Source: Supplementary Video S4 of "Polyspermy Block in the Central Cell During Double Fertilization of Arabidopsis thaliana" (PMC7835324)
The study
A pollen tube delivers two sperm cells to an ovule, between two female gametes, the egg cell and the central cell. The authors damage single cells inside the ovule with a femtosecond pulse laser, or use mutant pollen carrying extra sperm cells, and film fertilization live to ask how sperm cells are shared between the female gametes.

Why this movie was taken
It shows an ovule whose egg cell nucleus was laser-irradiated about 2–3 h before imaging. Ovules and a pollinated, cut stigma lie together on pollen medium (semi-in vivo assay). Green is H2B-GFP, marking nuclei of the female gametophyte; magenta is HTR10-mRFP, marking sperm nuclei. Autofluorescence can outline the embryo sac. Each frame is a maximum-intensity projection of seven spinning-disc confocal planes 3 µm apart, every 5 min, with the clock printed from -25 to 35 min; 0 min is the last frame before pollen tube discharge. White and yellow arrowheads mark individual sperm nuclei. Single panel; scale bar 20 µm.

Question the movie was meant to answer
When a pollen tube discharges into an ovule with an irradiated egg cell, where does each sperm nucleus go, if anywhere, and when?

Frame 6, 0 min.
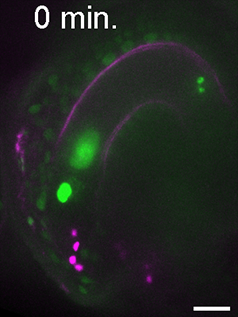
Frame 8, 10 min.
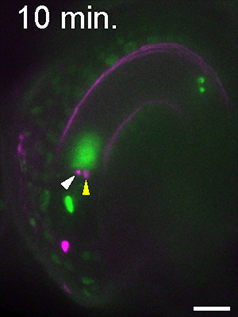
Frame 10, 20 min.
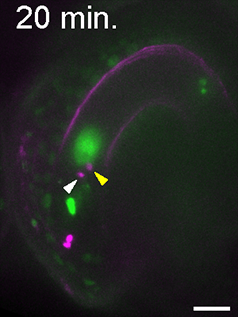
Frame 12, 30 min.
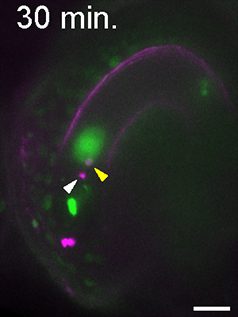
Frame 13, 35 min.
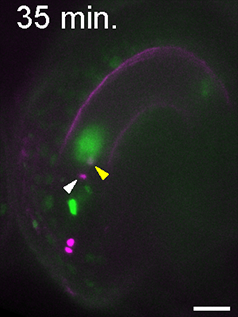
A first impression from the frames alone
One sperm joins the central cell while its partner is left unused beside a damaged egg. Seen: the two HTR10-mRFP nuclei arrive side by side at 5 min. The yellow-marked one then leaves, overlaps the rim of the central cell nucleus by 30-35 min, and turns pale and broad. The white-marked one stays compact and nearly in place to 35 min. Established: both sperm normally fuse within minutes and their nuclei part. Inference: the central cell took one sperm and did not take the spare, although it lay equally close. This suggests the central cell stops accepting sperm soon after its first fusion, or that the second sperm is not free to switch targets. Plasma membrane fusion with an egg that cannot move the nucleus is not excluded.

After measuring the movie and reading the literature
Central cell takes one sperm, leaves the other
In one plant ovule whose egg cell nucleus was hit by a laser, one of the two delivered sperm nuclei joins the central cell nucleus while the other stays compact near its release point until filming ends at 35 minutes, which is the result the source paper itself reports.

Two tests this claim needs are missing: a sperm-membrane marker, and filming past 35 min. And one control goes against its strong form, as set out below.

What is seen, in one ovule: two sperm nuclei arrive side by side, almost equally far from the central cell nucleus. The yellow-marked one travels about 7 µm to that nucleus's rim, widens and pales. The white-marked one shifts about 3 µm away in the first ten minutes, then stops and stays small and bright to 35 min. Two drift corrections agree and red background is steady. The observation is real, except that the spare sperm is not still at first.

Is the spare unfused? Stillness is weak evidence: the egg-bound nucleus of the non-irradiated control also settles by about 15 min. But it fades, from 252 at 20 min to 92 at 35 and 44 at 40, whereas the white one ends at 158-161 from about 185. Video 7 offers a second check in tes pollen: the main spare holds its position and outlasts the egg-fusing nucleus, although it too dims late. Unfused is the likely reading. Fusion with an egg that cannot process the nucleus is not excluded.

Is it finally refused? The movie cannot say. In Video 8 a spare nucleus stayed compact and still from 15 to 35 min, then entered the central cell. In Video 5, an egg-irradiated ovule, a compact second nucleus reaches the central cell nucleus. Fig. 3C puts four of ten timed extra entries at 20-60 min. So 'stops accepting sperm soon after its first fusion' is too strong.

Why was it not taken? The cause is untested here. The paper's counts favour a partial restriction in egg-irradiated ovules: single central-cell fertilization in 22 of 40 against 1 of 17 controls, and two sperm in the central cell in 1 of 40. With excess sperm, 10 of 18 ovules were polyspermic. A spare that is incompetent or cannot switch partner remains a fair rival.

None of this is new. The ovule is Fig. 2B, the spare starred; title, abstract, Table 1 and Discussion report the result and propose an incomplete central-cell block. Condensed against dispersed sperm signal is also an established read-out. Drift-corrected distances and the fading comparison are small checks that support the authors' scoring. Supplementary figure images could not be displayed; their legends were read.

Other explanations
1. The spare sperm is not competent or not free to switch: pre-assigned, insufficiently EC1-activated after egg damage, or held at the egg side (about 30%). For: early 3 µm shift away from the CCN. Against: no-fertilization rate (7/40) is like controls (2/17) and the central cell was usually fertilized. This movie cannot separate it from central-cell restriction.
2. Membrane fusion with the damaged egg, followed by failed nuclear migration and opening (about 12%). For: the early shift; in central-cell-irradiated ovules plasmogamy occurs while nuclear fusion can fail, nuclei roaming in 11 of 18. Against: white neither fades nor roams. No membrane marker.
3. Entry only delayed beyond 35 min (about 10%, given 1/40 polyspermy). For: Video 8 and Fig. 3C. Against: white's distance to the CCN plateaus at about 15.5 µm from 25 min, though a plateau also preceded entry in Video 8.
4. Drift, focus or bleaching artefact (<3%): two registrations agree, sac-edge red is stable.
Rivals 1 and 3 can coexist with central-cell restriction, so figures are rough.

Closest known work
PMC7835324 (source, opened): the identical ovule, claim and interpretation, with counts. Nothing of the finding is left as new.
PMC9953686 (opened at passages): dispersed against condensed HTR10-mRFP as read-out of fertilization success; single central-cell fertilization with dmp8dmp9, GCS1-RNAi and egg-secreted GCS1 lines. Same outcome type; the egg is not ablated.
PMC7616914 (review, opened at passages): central cell has no, or a less strict, polyspermy block than the egg, citing Scott 2008.
PMC2651519 (opened at passages): single fbl17 sperm predominantly fertilizes the egg; bears on partner choice, opposite target.

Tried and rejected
Drift: two registrations keep the result. Bleaching: red sac edge flat. 'Movement alone proves fusion': weakened, since the control egg-bound nucleus also moves little after 15 min; fading was used instead and the same fit detects it in Video 3. 'Still and compact to 35 min proves permanent rejection': rejected, because the late sperm in Video 8 looked the same before it entered. Limits of the fading test: early control peaks are saturated or overlapping; control summed signal fluctuates (1344 at 20 min, 1568 at 30, 956 at 35, 242 at 40), so separation is clear only by about 35-40 min; spare sperm in Video 7 also dims eventually (134 at 30 min to 35 at 110), and its second spare is faint throughout. A dim green streak near the spare from 10-20 min could be egg remnant or second synergid; not used. Automatic peaks in Video 5 are contaminated by autofluorescence.

